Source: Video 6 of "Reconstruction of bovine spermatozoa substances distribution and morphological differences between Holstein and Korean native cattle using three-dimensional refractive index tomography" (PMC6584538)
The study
The authors use a commercial holotomography instrument (HT-1H, Tomocube; laser interferometry) to image single bovine, porcine and mouse sperm without dyes, and measure the shape and refractive index of sperm from two cattle breeds, Holstein and Korean native.

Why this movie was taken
It is one of six movies showing that the instrument can follow sperm continuously. Sperm are in a drop of liquid on a glass slide, with no stain or fluorescent marker. The species is not stated for this movie; bovine is likely but unsure, and so is the breed. Single greyscale panel, apparently a screen recording of the instrument's live view; the fine stripes are probably interference fringes. The recorder's toolbar, the mouse pointer with its yellow disc and the small central cross are screen items, not sample. Many frames are repeats (about 400 distinct of 1716). No clock or scale bar is visible in the frames supplied, and the paper gives no frame interval for this movie.

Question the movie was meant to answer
How, if at all, do the sperm in the field move?

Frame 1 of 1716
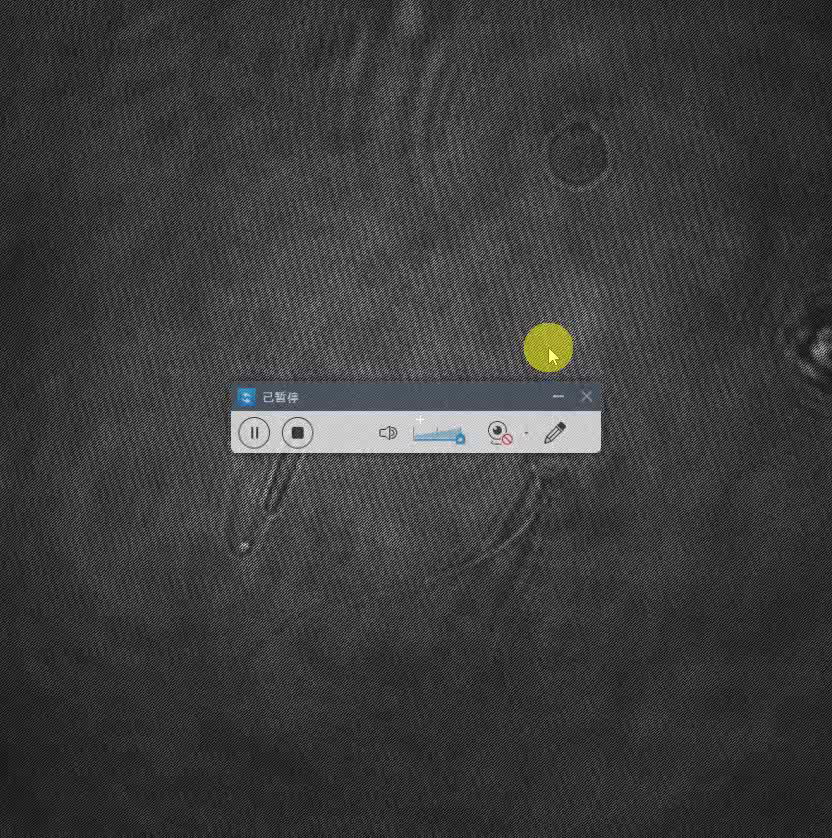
A mammalian sperm is a cell stripped down for delivery: a flattened head carries condensed DNA under an acrosomal cap, and a single flagellum drives it. Mitochondria wrap the midpiece, and the 9+2 axoneme runs on through the principal piece. Dynein motors, fuelled by ATP from mitochondria and glycolysis, slide the microtubule doublets. Because the doublets are anchored, sliding becomes bending, and bends normally travel from the neck to the tip, pushing the cell forward. Near glass, sperm often swim along the surface or stick by the head and pivot while the tail still beats. This recording asks which of these, if any, the cells here do. No dye is present, so contrast comes from how cell material delays and scatters light.

At the start, thin flagellum-like processes emerge from under the recorder's toolbar, which hides any attached heads. One forms a narrow hairpin with a bright point at its turn, possibly a tail folded back on itself; the other sweeps in a smooth arc beside a fainter, blurred strand, so part of it or another tail may lie out of focus. The faint round body and the bright object at the field's edge cannot be identified. Curvature alone does not prove beating, so whether these cells are motile remains open.

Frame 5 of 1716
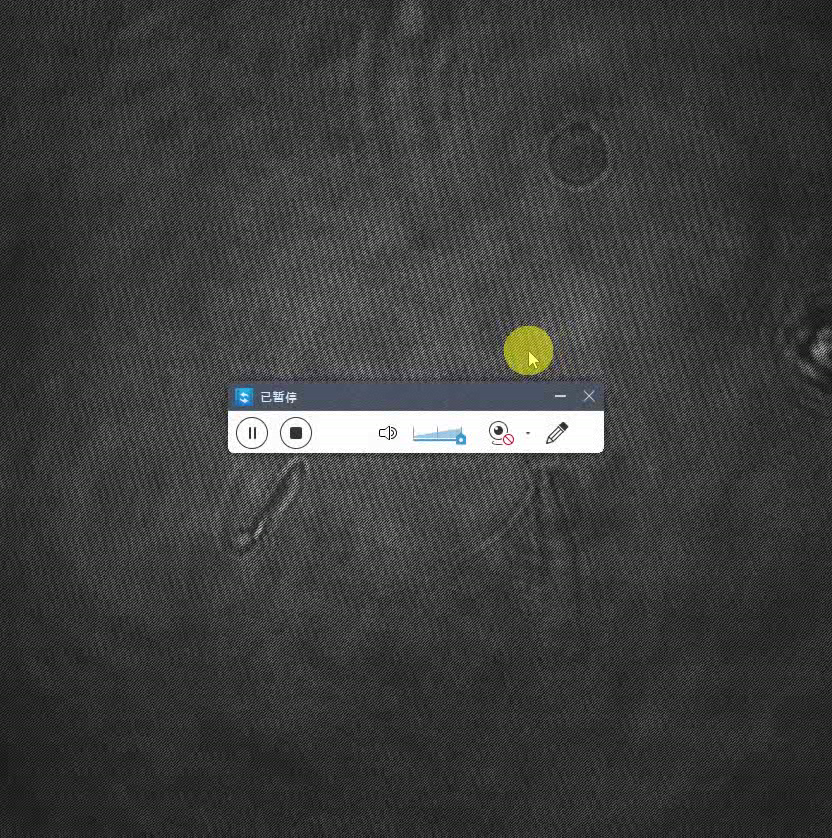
At least two cells are moving actively: within four frames both structures below the toolbar change shape, while the round body and the object at the field's edge stay put, which argues against stage drift or bulk flow. The first cell still fits a folded tail. Its bright turn remains, with a faint outer arm, and the inner arm has become a slim, closed outline, probably part of the sperm head seen edge-on or obliquely. If so, the flagellum doubles back beside its own head. The toolbar hides the rest, so a head alone is not excluded.

The second cell's arc has straightened and its far end has faded, while the blurred strands beside it have changed course. A flagellum is probably bending partly out of the focal plane, as expected if dynein-driven sliding switches between sides of the axoneme. The strands may be more than one flagellum. Neither cell shows clear forward progress, so tethering remains possible. Two snapshots cannot give beat frequency or wave direction.

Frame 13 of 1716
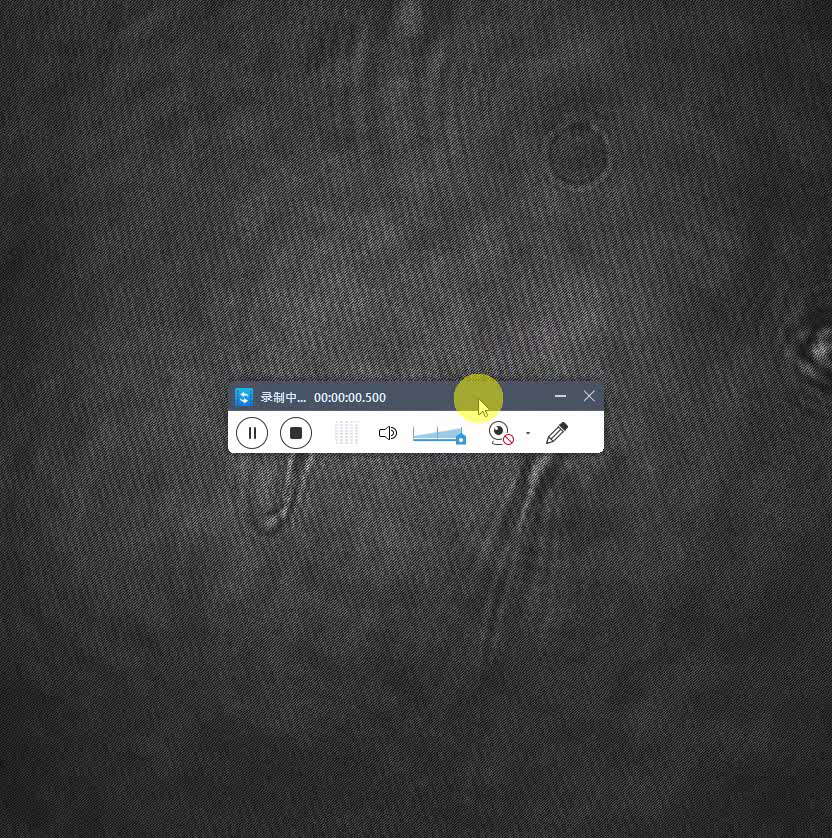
The first cell is rocking or rolling repeatedly: its two arms separate into a V, merge into one slim profile with a bright point at the free end, then separate into a U, while its long axis swings and returns. Two arms alternately overlapping and parting support a head with its flagellum folded beside it, turned to show first one face and then its edge. The bright point stays at the turn, as a thickened or end-on bend would. The free end swings through a small arc, with no net advance. Probably the part of the flagellum beyond the fold still beats and delivers alternating torque to the head, perhaps against a tether.

In the second cell, one strand sweeps progressively from a shallow to a steep angle, and more of its length comes into focus, while a blurred strand runs beside it. This looks like part of one beat stroke, presumably as active dynein sliding shifts across the axoneme, although the whole cell pivoting would look similar. The round body stays put, so flow is unlikely. The recorder's timer sits at 0.5 s, too coarse to give a beat rate.

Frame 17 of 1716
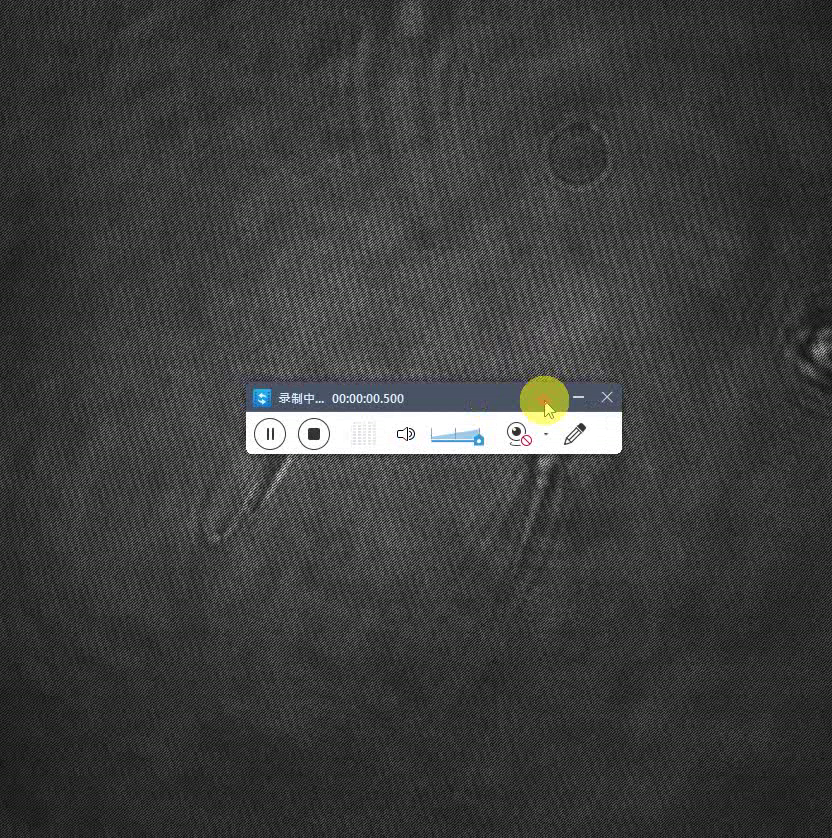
The first cell makes its largest swing so far: its body tilts sharply away from the second cell, then holds there. The free end, where the flagellum seems to fold back, travels much farther than the part at the toolbar's edge, so the cell is mainly pivoting about a point near or beneath the toolbar; my "small arc" was too modest. The outline has also slimmed and one long edge is crisp, probably because the head rolled toward edge-on and hid the folded arm, though a short forward slip is possible. Side-to-side thrust from the flagellum beyond the fold would swing the fold in this way, with the head acting as the less mobile end.

In the second cell the main strand has steepened further while its upper end hardly shifts, and its far part has faded again. The bend is probably carrying the distal tail out of focus. The round body remains still, so these cells appear to power their own movement, with no sustained travel yet.

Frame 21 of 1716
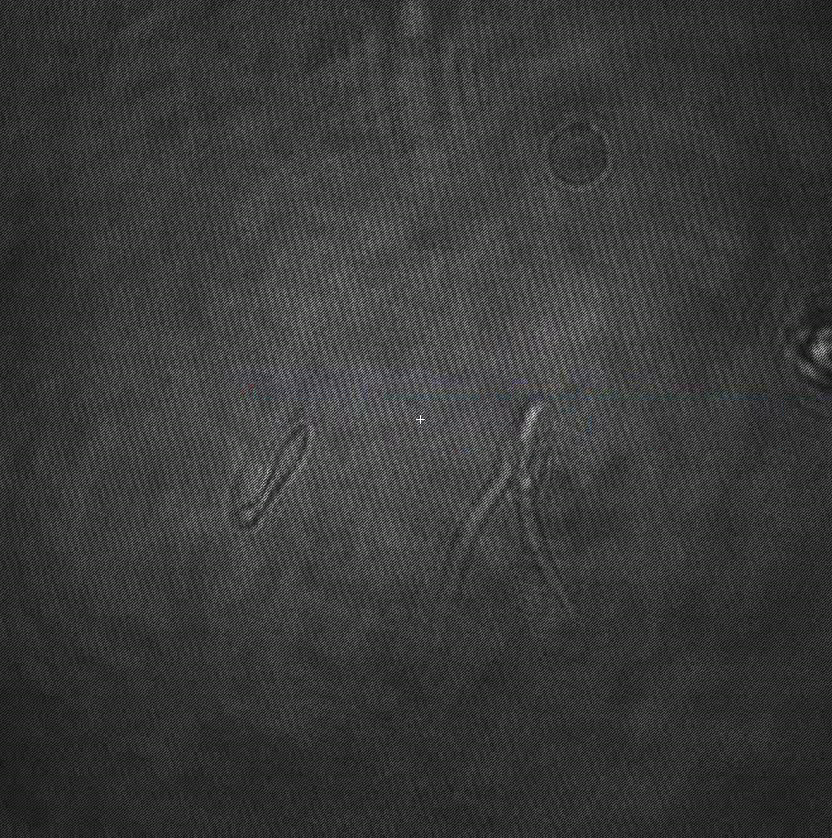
With the toolbar moved aside, the second cell shows one narrow, bright head, probably edge-on, with two flagella meeting at its rear. I would revise my single-tail reading: this is either one double-tailed sperm or two sperm overlapping or stuck at the head. The head rocks to a steeper angle while the strands behind it sharpen and spread, one swinging outward from nearly straight to curved. Two active tails pulling in different directions would favour rocking over progress.

The first cell is now seen whole. A slim, closed head narrows at one end toward the bright point, and a fainter strand curves back from there alongside the head. The head then opens from edge-on to a paddle as the cell swings toward its neighbour, so the flat head is rolling. No tail leaves the head's far end, contrary to my idea of one under the toolbar; the flagellum apparently leaves the neck and turns back sharply close behind it, in the midpiece. The bright point marks that fold, perhaps with trapped cytoplasm. Neither cell has clearly advanced.

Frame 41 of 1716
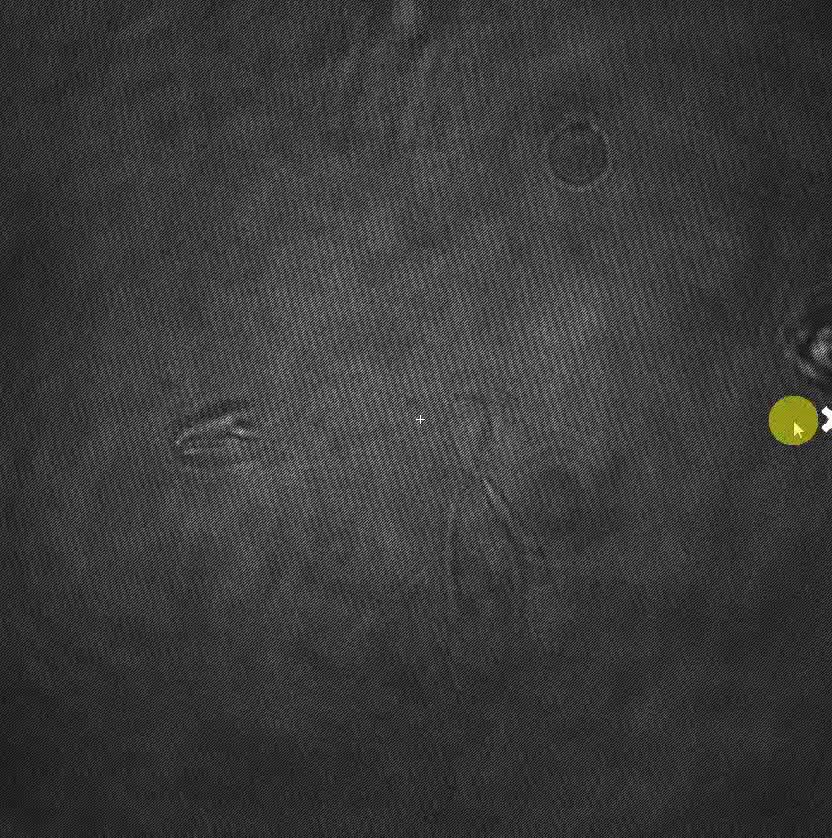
The first cell's fold opens into a broad U, revealing its flagellum: from the bend a faint strand runs toward the second cell, which confirms that the bright turn lies on the tail side of the head. The head and bend turn through a large angle, first gradually and then faster, so I would withdraw a fixed tether at the head's tip. Thrust from the flagellum beyond the bend, directed off the head's axis, probably spins the cell instead of driving it straight. It shifts only slightly.

In the second cell the two flagella spread into a wide, nearly symmetrical V, then change independently: one becomes thin and sharp and swings to a shallow angle while the other stays thick, blurred and steep. Such differences in focus and curvature are hard to get from one tail recorded at two stroke positions, so two flagella are the better reading. The head shows a bright edge and an oval outline together, which could be one flat head seen obliquely or two heads overlapping. Double tail or joined pair therefore remains open. The round body stays still.

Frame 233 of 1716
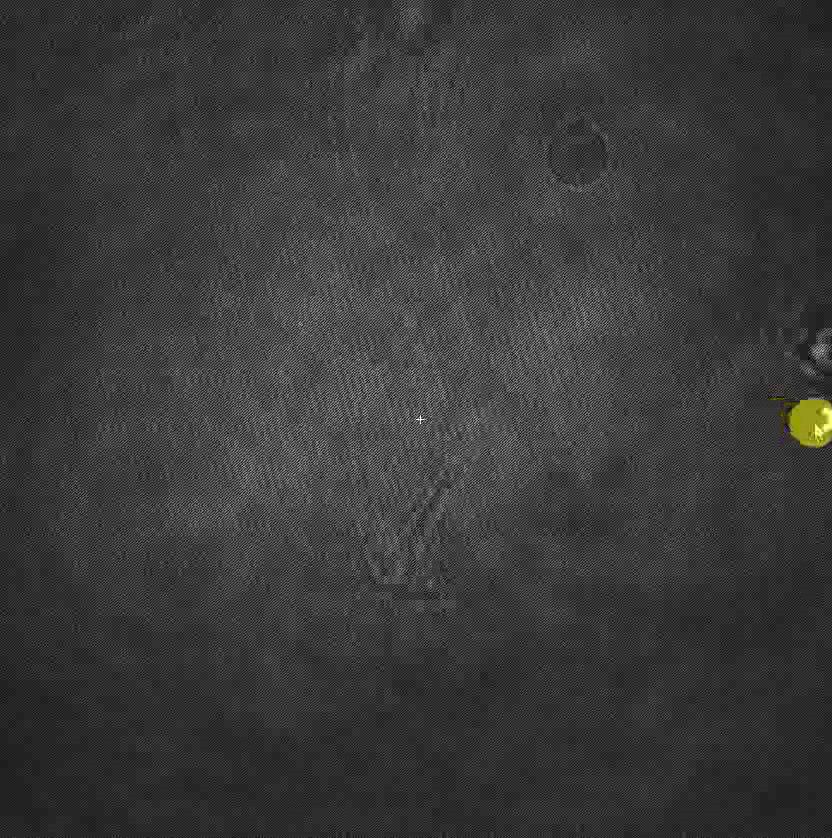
The first sperm travels and comes back, while another swims past. The passing cell is a blurred, elongated head with a straight tail behind it; it enters at the far edge below both cells and crosses about seven round-body diameters, head first, before leaving. The round body does not move, so this is self-propulsion, and its depth differs from the other two.

The folded sperm meanwhile moves two to three round-body diameters away from its neighbour with its tail trailing, then returns view by view until its bend lies beside it. That rules out a permanent tether. In other work, mouse sperm with hairpin flagella have motile principal pieces and progress backward [PMC9941515]; a similar bend-first thrust may act here.

From then on two cells work side by side. The U is the folded tail of the first, and the V belongs to the second, whose paired flagella spread and close behind a rocking head. Neither leaves. Compression blurs the last view, so whether the tails touch or only overlap cannot be judged.

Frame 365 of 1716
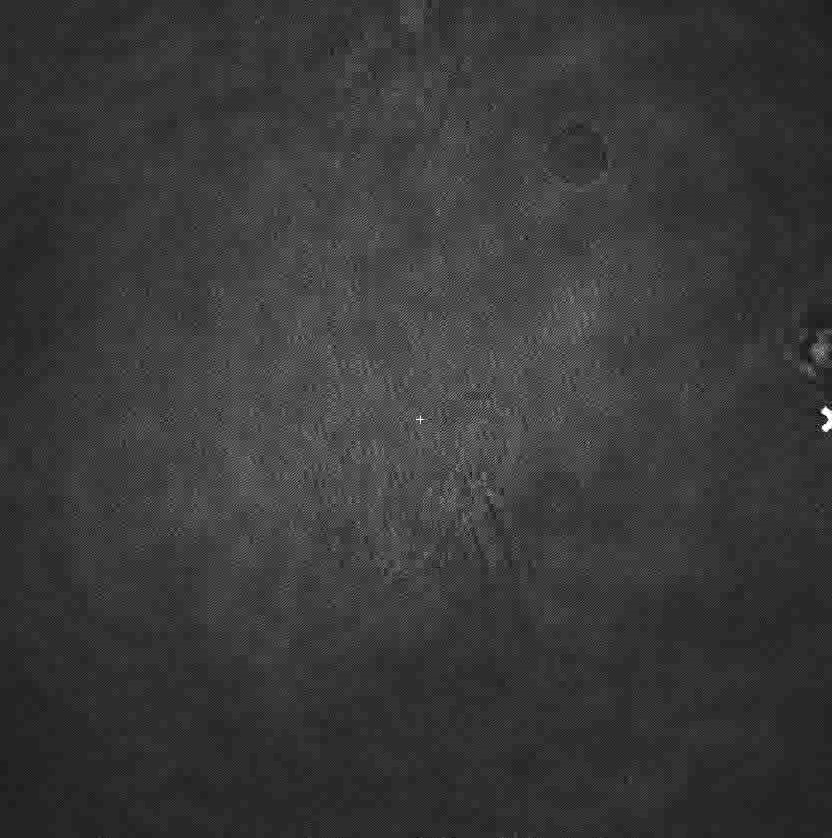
The two sperm stay side by side and keep reshaping without leaving. The U is the first sperm's folded tail: in the clearest view a slim, edge-on head lies along the inner arm, with the flagellum turning back beyond it. The bend widens and tightens, yet it never straightens in these views, so it is probably a persistent midpiece deformity on which the beat is superimposed, rather than a passing stroke.

Beside it, the second sperm's head alternates between a slim edge and a round outline as it rolls, and its two flagella leave the neck together. They run parallel, open into a V, and at times one sweeps across to meet the U. That crossing can make a single S-shaped outline that really belongs to two cells; whether they are physically hooked or only overlap in projection is unknown.

The pair shifts little against the still round body. Dynein-driven bending is evident in both, but thrust through a folded tail, and through two tails beating out of step, would mainly turn them. Compression hides detail at the end.

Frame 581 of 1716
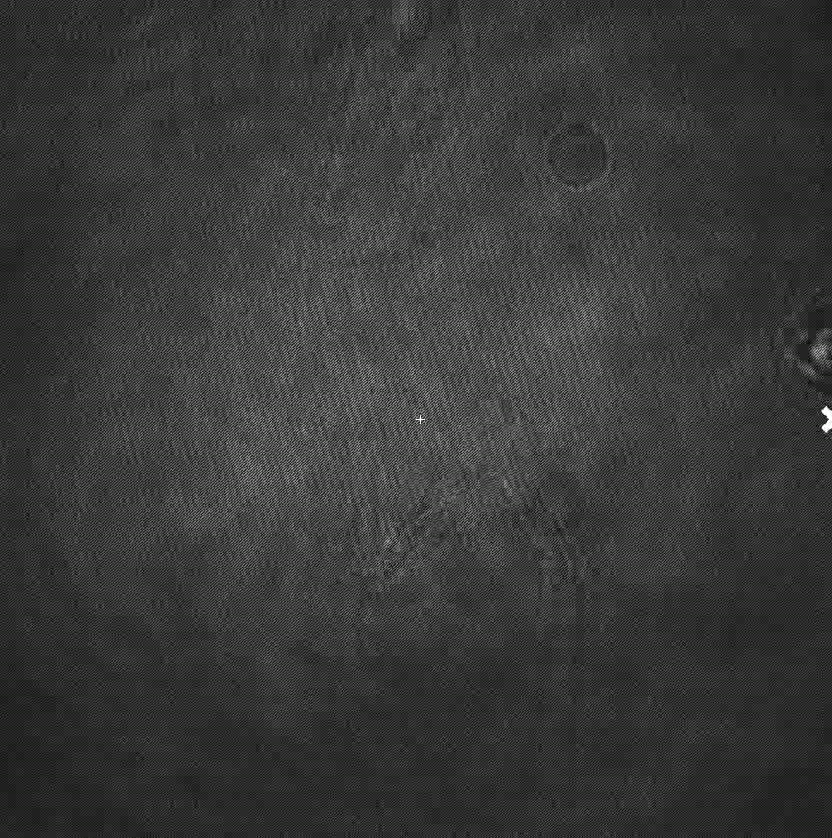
Both sperm are still active side by side, bending and rolling without leaving. The first keeps its U, which opens and closes slightly as the cell turns. The second gives some of its clearest views yet: an oval head, seen nearly face-on, has two separate flagella leaving its rear, one curving away from the first cell and the other running toward the U. Minutely later views show the same two flagella nearly parallel, then straight and spread. Their shapes change independently, which favours two real flagella, either a double-tailed sperm or a second cell stuck behind the same head.

One of these flagella repeatedly reaches the first sperm's bend, so strand and U look continuous; the separate oval head and the second flagellum show that two cells are involved. Possibly the tail is caught in the fold, which would help to keep the pair together, but simple overlap would look the same.

By the end compression turns the outlines into a blurred arch. Dynein can evidently form deep bends here, yet they reorient the cells instead of carrying them away. The views are too widely spaced to follow a bend wave.

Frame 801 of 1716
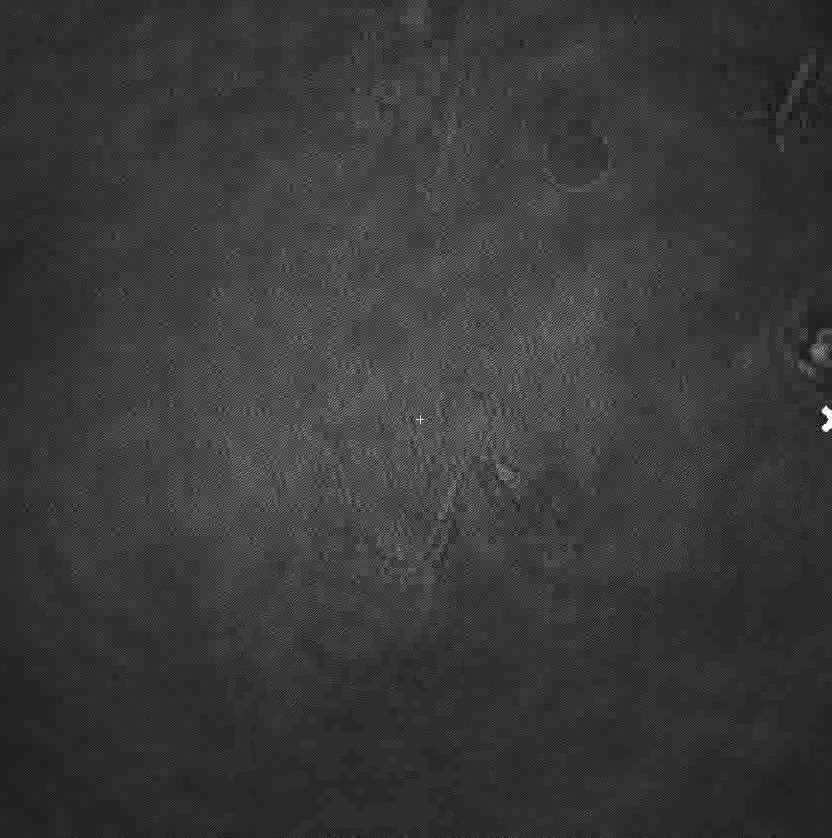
Two sperm keep beating and rolling beside each other. Several sharp views separate them. The first shows a slim, edge-on head with its flagellum folded back in a U; as it rolls, head and folded arm part or overlap. The second shows a head that changes from slim to oval, with two flagella from its neck: in one view they spread in opposite directions, in another one sweeps in a long curve to the first cell's bend while its partner hangs straight. Because the first cell's own head can be seen inside its U, the connecting strand belongs to the second sperm.

The bend and the fork both persist through every posture, so they are probably structural, with the dynein-driven beat moving them about. Off-axis thrust from the fold and competing strokes from two tails would explain turning with little progress, although a weak hold on the glass or on each other could add to it.

A thin, elongated structure also appears at the field's edge beyond the still round body and changes its tilt, probably another sperm arriving or coming into focus, but its swimming was not seen.

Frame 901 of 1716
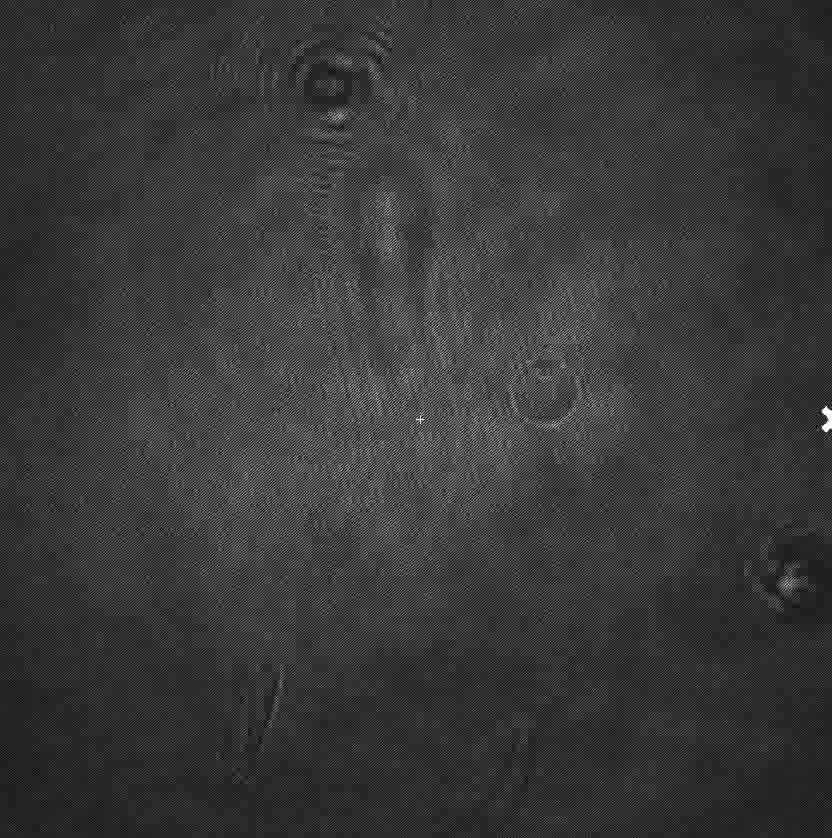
The two sperm now come apart, still bending. Early on the second gives a sharp view: a slim, closed head has two flagella at its rear, one running straight to the first cell's bend and one hanging beside it. Later the cells are clearly separate. The first shows a crisp, narrow head tapering to the bright fold, with its tail returning alongside; the second shows its fork several head widths away. The separation means that any entanglement was temporary, and it leaves the two cells with their own distinct shapes.

The round body and bright object jump together sideways, partly return, and later shift along the other axis. That shared motion is almost certainly the operator moving the stage, not swimming, and it brings the ringed object and a blurred elongated shape into view. Measured against the round body, both sperm keep roughly their old neighbourhood.

The thin structure at the field's edge tips over before the stage moves, and an elongated body near there again changes tilt while the view is held, probably another motile sperm rocking under its own flagellum.

